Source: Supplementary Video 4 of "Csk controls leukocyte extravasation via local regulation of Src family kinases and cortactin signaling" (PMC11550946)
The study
The authors delete Csk, a negative regulator of Src family kinases, in mouse endothelial cells, and test what this does to vascular permeability and to leukocyte rolling, adhesion and exit from vessels. They also test whether cortactin, a Src substrate that promotes actin assembly, is involved.

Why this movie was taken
It is an illustrative intravital recording of a postcapillary venule in the inflamed cremaster muscle of an anaesthetised cortactin-knockout mouse with tamoxifen-induced, endothelial-specific Csk deletion (CttnKO/CskiECKO; tamoxifen daily for 5 days). IL-1β was injected into the scrotum 4 h before the muscle was prepared. Its companion, Video 3, shows a cortactin-knockout mouse with intact Csk. Single greyscale panel; no fluorescent marker is mentioned. Upright microscope, 40x objective. Analysed venules were unbranched and 20 to 30 µm wide. Recorded at 10 frames/s; no clock is printed, and about half of the file's frames are duplicates, so total real time is unsure. Scale bar 25 µm.

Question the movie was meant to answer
How do leukocytes behave in and around an inflamed venule when both cortactin and endothelial Csk are missing (rolling, adhering, outside the vessel)?

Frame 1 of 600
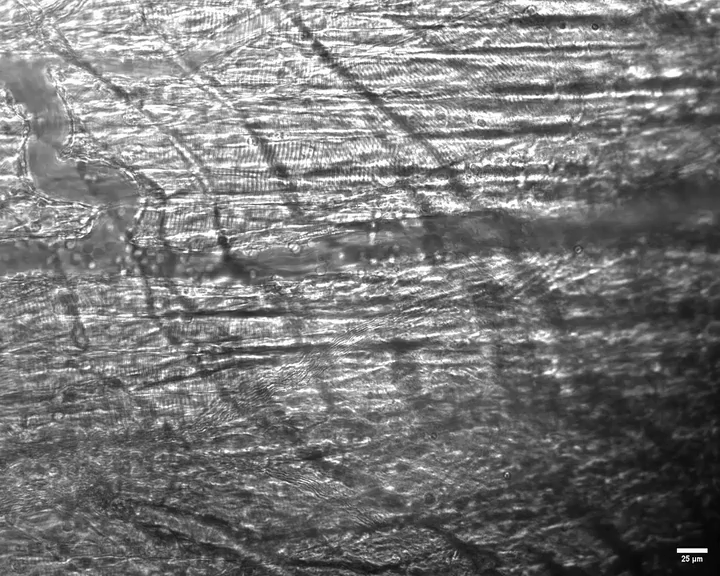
A postcapillary venule is draining blood through inflamed cremaster muscle, and leukocytes are already gathered in it about four hours or more after IL-1β. Cross-striated muscle fibres surround the vessel, and a winding side vessel meets it; thin oblique vessels, probably capillaries, cross the fibres. With no label, contrast comes from light absorption and refraction: flowing red cells blur into a smooth grey column, while leukocytes stand out as round, refractile bodies.

In such venules, IL-1β is known to make endothelium display selectins, which slow leukocytes into rolling, and ICAM-1 and VCAM-1, which bind activated integrins and arrest them before they cross the wall. Csk restrains Src family kinases, which phosphorylate junctional proteins and cortactin; cortactin supports actin assembly and, in earlier work, ICAM-1 clustering and adhesion. Here cortactin is absent and endothelial Csk deleted, so the movie probes leukocyte behaviour when Src signalling is probably raised but this substrate is missing.

Several round cells lie within or over the venule, clustered near the side-vessel junction and along the middle segment, some close to the wall, consistent with capture. One still cannot separate rolling from firm adhesion. A few rounded profiles beside the vessel may be emigrated leukocytes, but their identity and depth are uncertain.

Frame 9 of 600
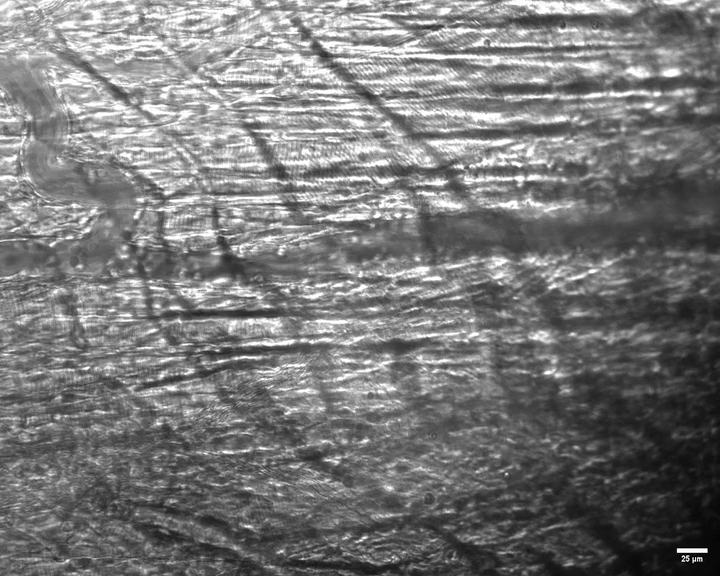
Leukocytes are already rolling along the venule: a round cell between the middle segment and the side-vessel junction moves about 11 µm toward that junction in eight file frames, while nearby capillaries stay put. Such slow, hugging movement fits selectin bonds that form in front and break behind under shear, and it suggests blood flows toward the junction. A neighbour in the middle segment moves the same way, less far.

The other round cells inside the venule are shifting too, including those along its margin, most by roughly 4-10 µm and one by only 2-3 µm. Their speeds differ, but none that can be followed is at rest, so this is a population of rollers rather than a mix of rolling and arrested cells. Only the profiles outside the upper edge keep their places with the muscle; they may be leukocytes that have left, or muscle features. Capture can thus begin without cortactin or endothelial Csk, though how efficiently is unknown.

The sudden fading of many round cells in the current frame coincides with blurring of muscle striations, so a focus shift, not mass detachment, explains it.

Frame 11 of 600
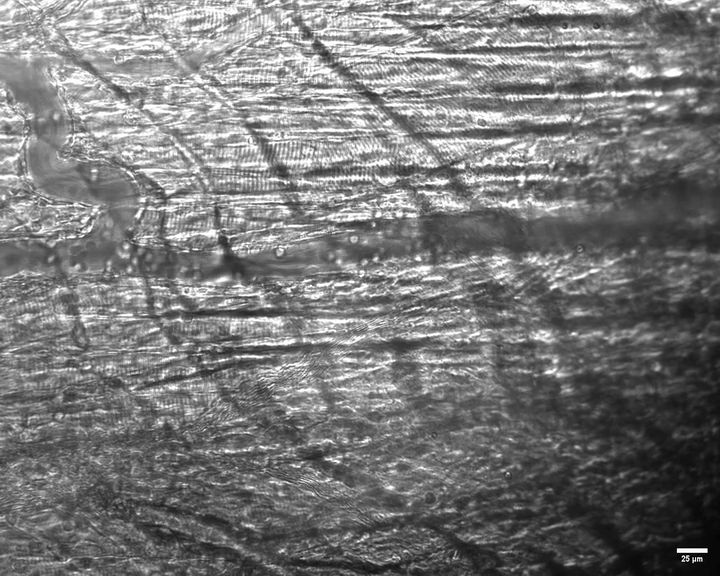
The leukocytes were still in place and never stopped rolling: round cells reappear along the middle segment and near the side-vessel junction as muscle striations sharpen again, so this is refocusing, not new recruitment. The prominent cell between the middle segment and the junction has moved on by about 2 µm in these two frame steps, and most others that can be followed by about 1-3 µm, all toward the junction. That continues the earlier pace without a visible pause, as expected when selectin bonds at the rear break while new ones form in front. Two steps are too few to judge arrest of any one cell.

Streaked, blurred blood beside these cells suggests that flow continues, so wall bonds probably hold them well below blood speed. Two round profiles just outside the venule's apparent edge keep their positions. They may be leukocytes that have crossed the endothelium, but cells over or under the wall, or muscle features, would look similar. Round profiles in the winding side vessel suggest that leukocytes occupy it too.

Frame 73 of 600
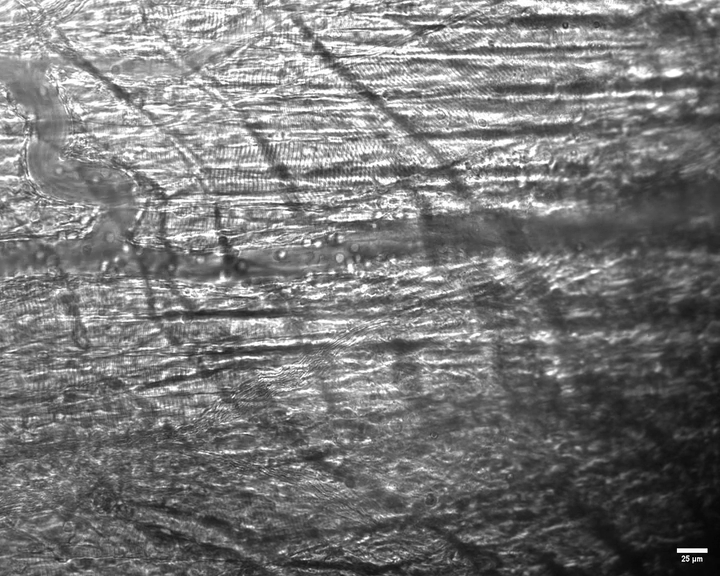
Leukocytes now roll past as a loose stream, moving along the venule toward the side-vessel junction. Round cells in the middle segment shift the same way by roughly 6-13 µm per ten file frames, while the crossing capillaries stay put. The group's upstream end empties and no comparable group follows within this interval. That supports the inferred flow direction and suggests leukocytes arrive in swings of density, perhaps because neighbours collide or are delivered together.

Rolling speeds differ between cells, as expected if each has its own number of selectin bonds under similar shear. One place stands out: at the lower wall of the upstream stretch a cell slows to about a third of the usual pace and then sits for several frames where another had just lingered. A sticky patch of endothelium or a bend in the wall could both brake cells there.

The prominent cell seen earlier has rolled on, and other cells have taken its place. The small round profiles just outside the upper edge hold position while others pass. This fits emigrated leukocytes, though depth remains unresolved. Rolling therefore persists without cortactin and endothelial Csk; durable adhesion inside the vessel is not yet demonstrated.

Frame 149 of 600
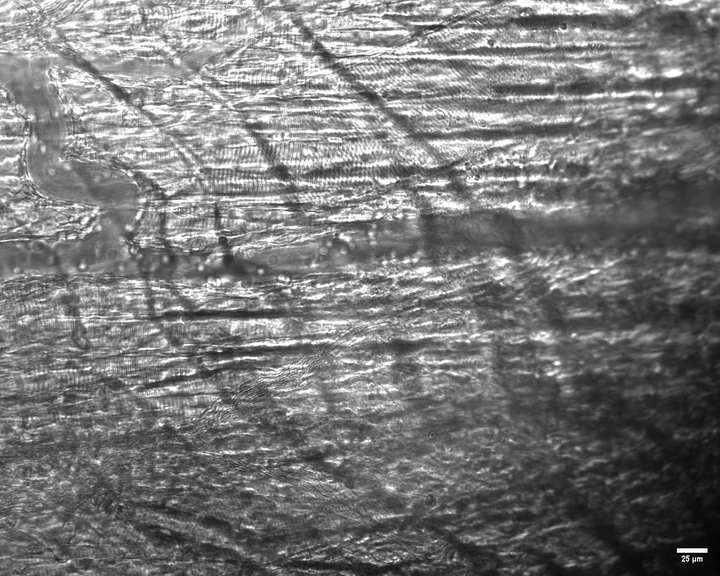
A second dense group of rolling leukocytes is now following the first through the venule, so recruitment continues after the gap. The earlier group advances toward the side-vessel junction, some cells along the lower wall, while a new cluster enters the emptied upstream stretch. Cells cover about 7-16 µm per ten file frames, typically about 10, much as before. That steady progress fits selectin bonds continually replaced under shear, with few of these cells yet receiving enough integrin activation to stop. Repeated groups probably reflect uneven delivery or collisions between rolling cells, rather than pulses of endothelial activation, which would take far longer.

The winding side vessel carries rollers too: round cells move along its bend toward the junction, so it is probably a venular tributary.

One small ring-like body in the middle segment, clear now that focus is good, stays put while rollers pass across it. At about 6 µm it is smaller than the rollers and does not deflect them, so it may be an attached cell or something above or below the lumen. The small profiles beside the upper edge also hold position; none is seen crossing. A cell near the junction occupies a similar place in both frames, but replacement by another roller remains possible, so firm adhesion is unproven.

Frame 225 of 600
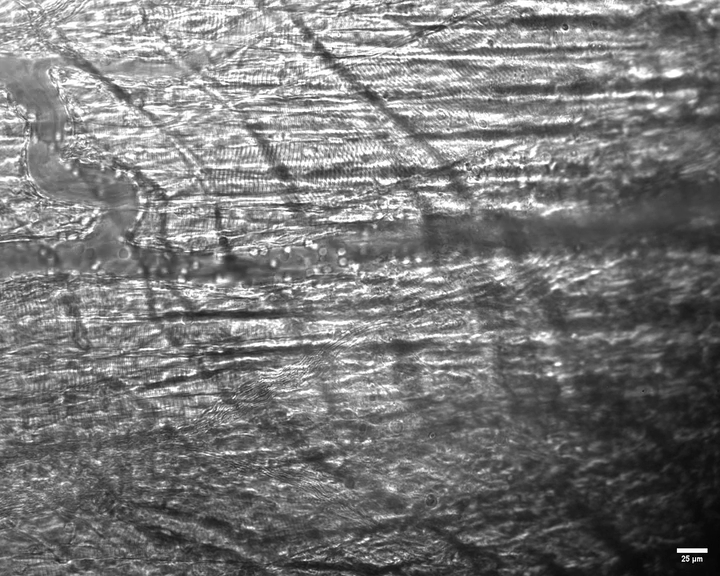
The venule keeps supporting a nearly unbroken flux of rolling leukocytes. Round cells repeatedly enter the middle segment and roll toward the side-vessel junction, and a string of them now stretches along this segment with more behind it near the lower wall. The segment is never empty for long, so the "batches" are better read as density swings in a continuous stream. Some cells look bright and others ring-like, probably because they roll at different depths around the wall.

The tributary now delivers a dense wave of its own: a file of round cells enters its upper stretch and rounds the bend toward the junction, so IL-1β-activated endothelium supports rolling there as well.

Most cells near the lower wall are successive rollers, not adherent ones. Near the junction one cell slows to roughly a third of the usual pace for about fifty file frames, without stopping. Slow rolling commonly reflects integrins starting to help selectins [PMC5098908], but local shear beside the inflow could also do it. Selectin-type capture thus seems to outpace integrin arrest.

The small profiles outside the upper edge and the ring-like body in the middle segment remain in place, but no crossing is visible.

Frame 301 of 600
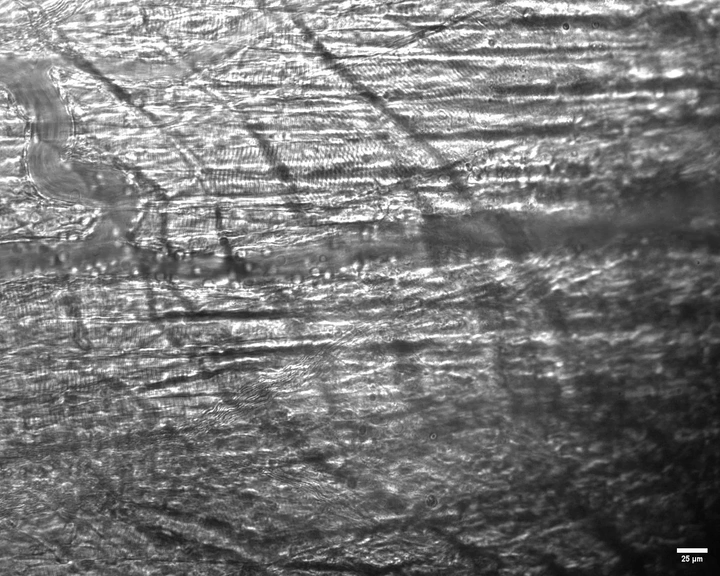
The venule still carries leukocytes by rolling, but a few now stop briefly at one place on the lower wall of the upstream stretch. A bright cell reaches this spot, stays there for about forty file frames (about 4 s if each is a 0.1 s recording step) while followers pile up behind it, then leaves quickly and the queue clears. Cells had already slowed at this same site. Integrin bonds that hold and then give way could explain it, which would fit the weak ICAM-1 clustering reported without cortactin [PMC9139066]; a bend that traps cells is just as possible. Firm adhesion is commonly scored after about 30 s at rest, so this is a transient stop.

Elsewhere the string that filled the middle segment has moved on toward the junction, leaving a looser group, many along the lower wall. Round cells beyond the junction show that most keep rolling past the side vessel. In the tributary the dense file rolls out of the bend toward the junction, so two streams converge there.

The ring-like body in the middle segment and the small profiles outside the upper edge keep their places. Emigrated leukocytes typically crawl only micrometres per minute, so this stillness does not show whether the outside profiles are migrating.

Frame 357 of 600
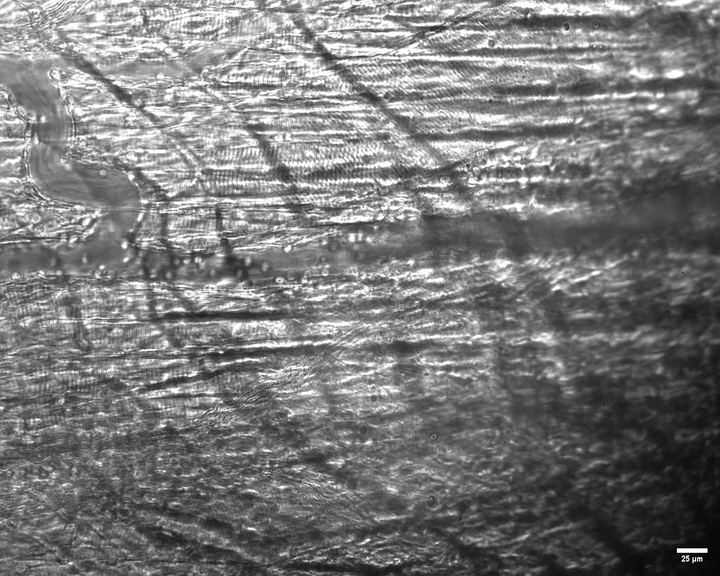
The venule keeps recruiting leukocytes by rolling, and its upstream supply along the upper wall has refilled. A short file of round cells emerges along the upper wall of the upstream stretch and rolls toward the junction, reaching the middle segment as a loose cluster. Cells ahead of it advance the same way along the lower wall, so both sides of the vessel support rolling, as expected if IL-1β has activated endothelium around the whole circumference. The file seems to start where the venule comes into focus, so capture probably began further upstream.

Within this file a slow cell is caught up and passed: it covers under 20 µm in fifty-odd file frames, about a third of the usual pace, while neighbours overtake it on the same wall. Shear must be similar for both, so this cell probably has more or stronger bonds, and cells bunching behind it show how a file can form.

Near the junction the rollers are more crowded, and round cells continue past it, while the tributary's dense file has thinned. Crowding could reflect slower rolling there or the arrival of earlier groups. The pile-up on the lower wall has cleared, so rolling dominates over arrest. The profiles outside the upper edge hold position, and no crossing is seen.

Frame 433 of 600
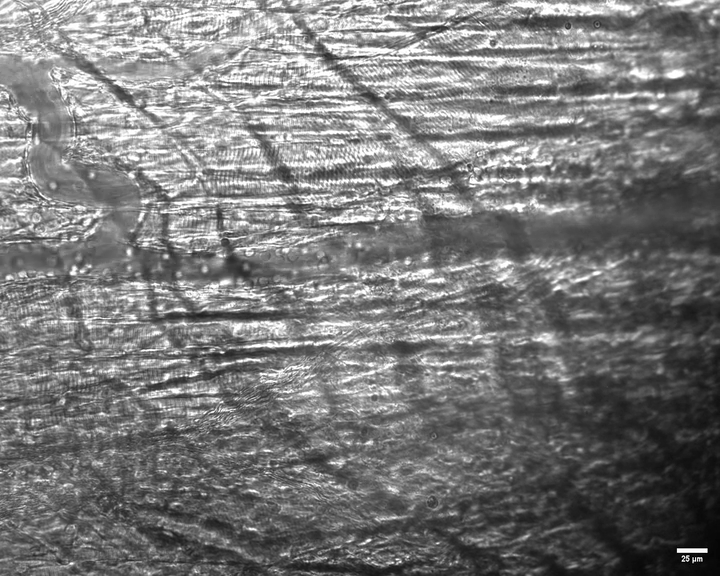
The venule still moves leukocytes along by rolling, and this interval gives a clear example of it. The short file on the upper wall of the upstream stretch advances through the middle segment as a recognisable group, covering roughly 45 µm in about forty-five file frames, the typical pace here. Its spacing loosens only slightly, so its cells probably feel similar shear and selectin density. Integrin activation has not stopped the group along this path. A sparser set of round cells follows.

Beyond the junction, the venule holds several bright round cells, so the crowd there is at least partly passing onward rather than stopping. In the tributary, single round cells now roll around the bend toward the junction, well below the speed of the streaking blood, so it is still feeding leukocytes in after its dense file has passed.

Apart from the small ring-like body in the middle segment, whose depth is unknown, no cell over the venule can be followed at rest throughout. The profiles outside the upper edge show no clear displacement, and no crossing is visible.

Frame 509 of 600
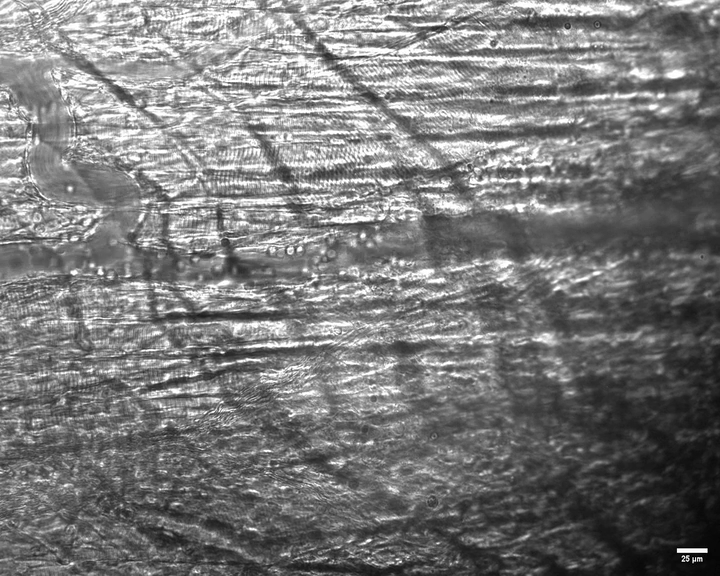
Leukocytes keep rolling in both vessels, and the sticky-looking place on the lower wall of the upstream stretch holds cells again. One bright cell stops there about twenty file frames into the interval, a second stops just behind it, and both stay almost motionless for about 35-50 file frames (3-5 s if each is a 0.1 s step) before moving off just after the current frame is reached or still there now. Stops recurring at one site argue for local wall properties, either endothelium richer in integrin ligands and chemokine or a bend that brakes cells. They remain far shorter than the usual criterion for firm adhesion.

In the tributary one bright round cell passes around the bend, covering roughly 55-60 µm in about sixty file frames while the wall and striations stay put, and another ahead of it moves the same way. Its pace is close to that in the main venule, so selectin bonds on IL-1β-activated endothelium probably slow cells there too. The two streams converge, and this inflow probably adds to the crowding near the junction.

In the main venule, the earlier file has moved on and a fresh group occupies the middle segment, with more cells behind it. Rolling thus remains plentiful without cortactin and endothelial Csk. The profiles outside the upper edge give no sign of crossing.

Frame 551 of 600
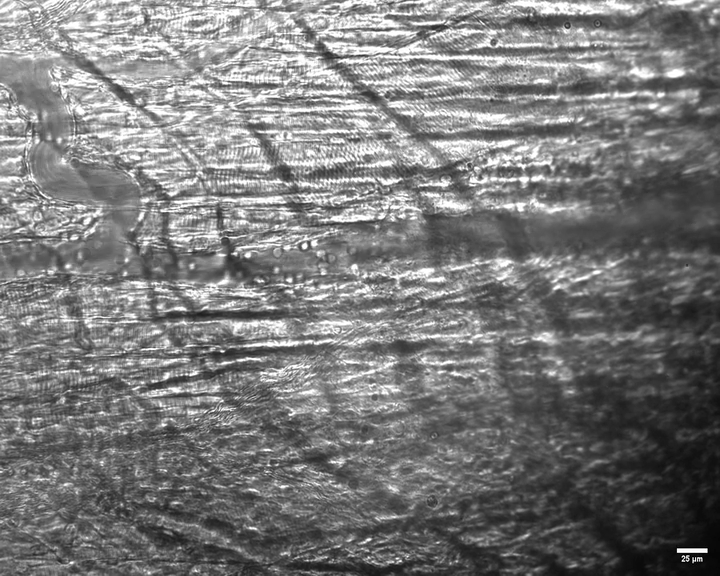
The venule is still passing leukocytes along rather than retaining them, and the fresh group in the middle segment shows this. A bright pair on the upper wall keeps its spacing while covering about 45-50 µm toward the junction in some forty file frames, slightly faster than earlier groups. A short file ahead of it moves more slowly. The pair ends almost where that file began, so the wall looks occupied throughout only because one set of cells replaces another. Catching up like this is probably how clusters form.

Speeds now span a wide range. One blurred cell in the middle segment creeps only about 5 µm while its neighbours cover about 40, and the two cells held on the lower wall have let go and rolled on. Slow rolling and short stops are what partial integrin engagement would give, though the movie reports no integrin state.

Few cells follow, leaving the upstream stretch sparser. The tributary's round cell passes on toward the junction and fades, probably as it rolls out of focus, while new round cells enter the tributary's upper stretch behind it, so that inflow continues.

The profiles outside the upper edge hold position. Without quantified comparison with Csk-intact venules, these cells show that rolling persists, not whether Csk loss changed it.

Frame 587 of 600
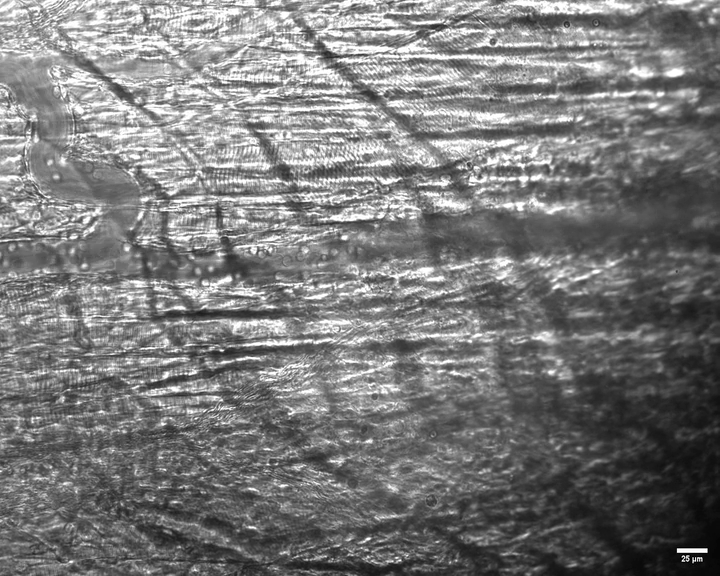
Leukocytes are still rolling in both vessels, and the tributary keeps up its supply. Two bright round cells, already in its upper stretch at the previous frame, move into the bend while the wall stays put. The leader covers close to 40 µm in 36 file frames and the follower only about 20 µm, so their gap widens although both feel the flow of the same bend. The leader's pace resembles that of the main venule's rollers; both lie well below the streaking blood, as selectin bonds would impose, and the difference probably reflects bond number or position across the bend.

In the main venule, the bright pair has left the middle segment, and a looser set of round cells now follows along the upper wall, so the sparse supply was another swing in delivery. The slow, blurred cell in the middle segment continues to creep toward the junction at well under a fifth of the usual pace. Others lie past the junction, consistent with onward passage.

Rolling clearly persists without cortactin and endothelial Csk, while the only body over the lumen seen at rest throughout is the small ring-like one, whose depth is unknown. The profiles outside the upper edge show no clear displacement, and no crossing is visible, leaving adhesion and emigration unresolved.

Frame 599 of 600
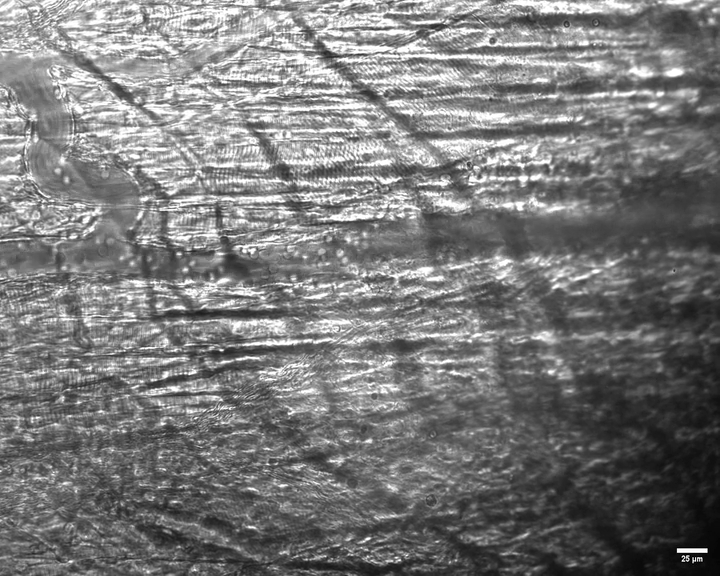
Leukocytes keep rolling in both vessels to the end of the recording. In the tributary, the two bright round cells move further into the bend, roughly 7-10 µm in 12 file frames, and remain a close pair while the wall stays put. Their steady pace is again what selectin bonds continually replaced under shear would produce. In the main venule, round cells in the middle segment and near the junction shift and rearrange too, but their crowding makes individual matches uncertain over so short a time.

The interval lasts about a second, so a cell that appears still could be only pausing. The profiles outside the upper edge hold position and no crossing is seen.

Over the whole movie, IL-1β-inflamed endothelium lacking both cortactin and Csk clearly supports abundant rolling, with a few very slow cells and repeated stops of a few seconds at one place on the lower wall. Lasting adhesion of a leukocyte was not demonstrated: the one small body that rested over the lumen may lie outside it. The outside profiles' emigration is only possible. Whether Csk loss changes rolling or adhesion needs measured comparison, in many venules, with the cortactin-knockout venules of Video 3.

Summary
In inflamed venules, IL-1β is known to make endothelium display selectins, which capture leukocytes into rolling, and integrin ligands that can arrest them before exit. The movie mainly shows the first step. From frames 1-11 onward leukocytes roll toward the side-vessel junction, typically about 10 µm per ten file frames (most 7-15), with no change in typical pace to the end. The stream is almost continuous, with swings in density, along both walls and past the junction. A file kept its order for about 45 µm between frames 357 and 433, and a bright pair covered 45-50 µm by frame 551, slightly faster. The side vessel, probably a tributary, carries rollers toward the junction throughout, most densely around frames 150-330. A few cells depart from steady rolling: some roll at a third of the usual pace or less (frames 301-382, 490-587), and cells stop for about 35-50 file frames at one lower-wall site (about 240-276 and 455-508) and then leave. Cells advance at nearly every file frame, so at 10 frames/s the movie would span about 60 s and typical rolling be about 10 µm/s; without a clock this stays provisional. Profiles outside the upper edge stayed put, and no crossing was visible.

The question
The movie answers partly. Rolling is clear: leukocytes roll abundantly without cortactin and endothelial Csk, shown best by frames 73, 433, 509 and 551. Adhesion appears only as transient stops of a few seconds, well short of the usual 30 s criterion. One small ring-like body over the middle segment stays put for most or all of the recording, but it is smaller than the rollers, which pass across it, so it may lie outside the lumen; crowding may hide other adherent cells. The outside profiles, present from frame 1 to 599, may be emigrated leukocytes, though depth and identity are uncertain and no exit was seen. In Video 3, one venule with intact Csk, cells also roll and cover only about half as much distance per file frame, but vessel, flow and true timing differ. One venule of each cannot show whether Csk loss changed rolling speed, adhesion or emigration; that needs measured flow and replicate animals.

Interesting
Leukocytes repeatedly slow or stop at one lower-wall site and queue behind a held cell (frames 34-76, 240-284, 455-508). A patch rich in ICAM-1 and chemokine, with integrin bonds that soon fail, could cause this; weak ICAM-1 clustering without cortactin [PMC9139066] would fit. A bend that brakes cells is the rival. The stops are fairly certain, the cause is not. Staining ICAM-1 in the same venule, blocking LFA-1 and Mac-1, and mapping flow would separate these.

Neighbouring rollers differ greatly in speed: at frames 301-382 and 490-587 faster cells pass slow ones. Leukocyte subsets, partial integrin engagement or depth could explain it. I am fairly confident of the speeds, less of the reason. Tracking Ly6G-labelled neutrophils with β2-integrin blockade would test it.

Two streams of rollers converge at the junction, the tributary adding a dense wave around frames 150-330. This inflow and altered shear may promote crowding there; the convergence is clear, its effect a guess. Velocity mapping and counts of adherent cells at junctions versus straight segments, over minutes and with a real clock, would test it.

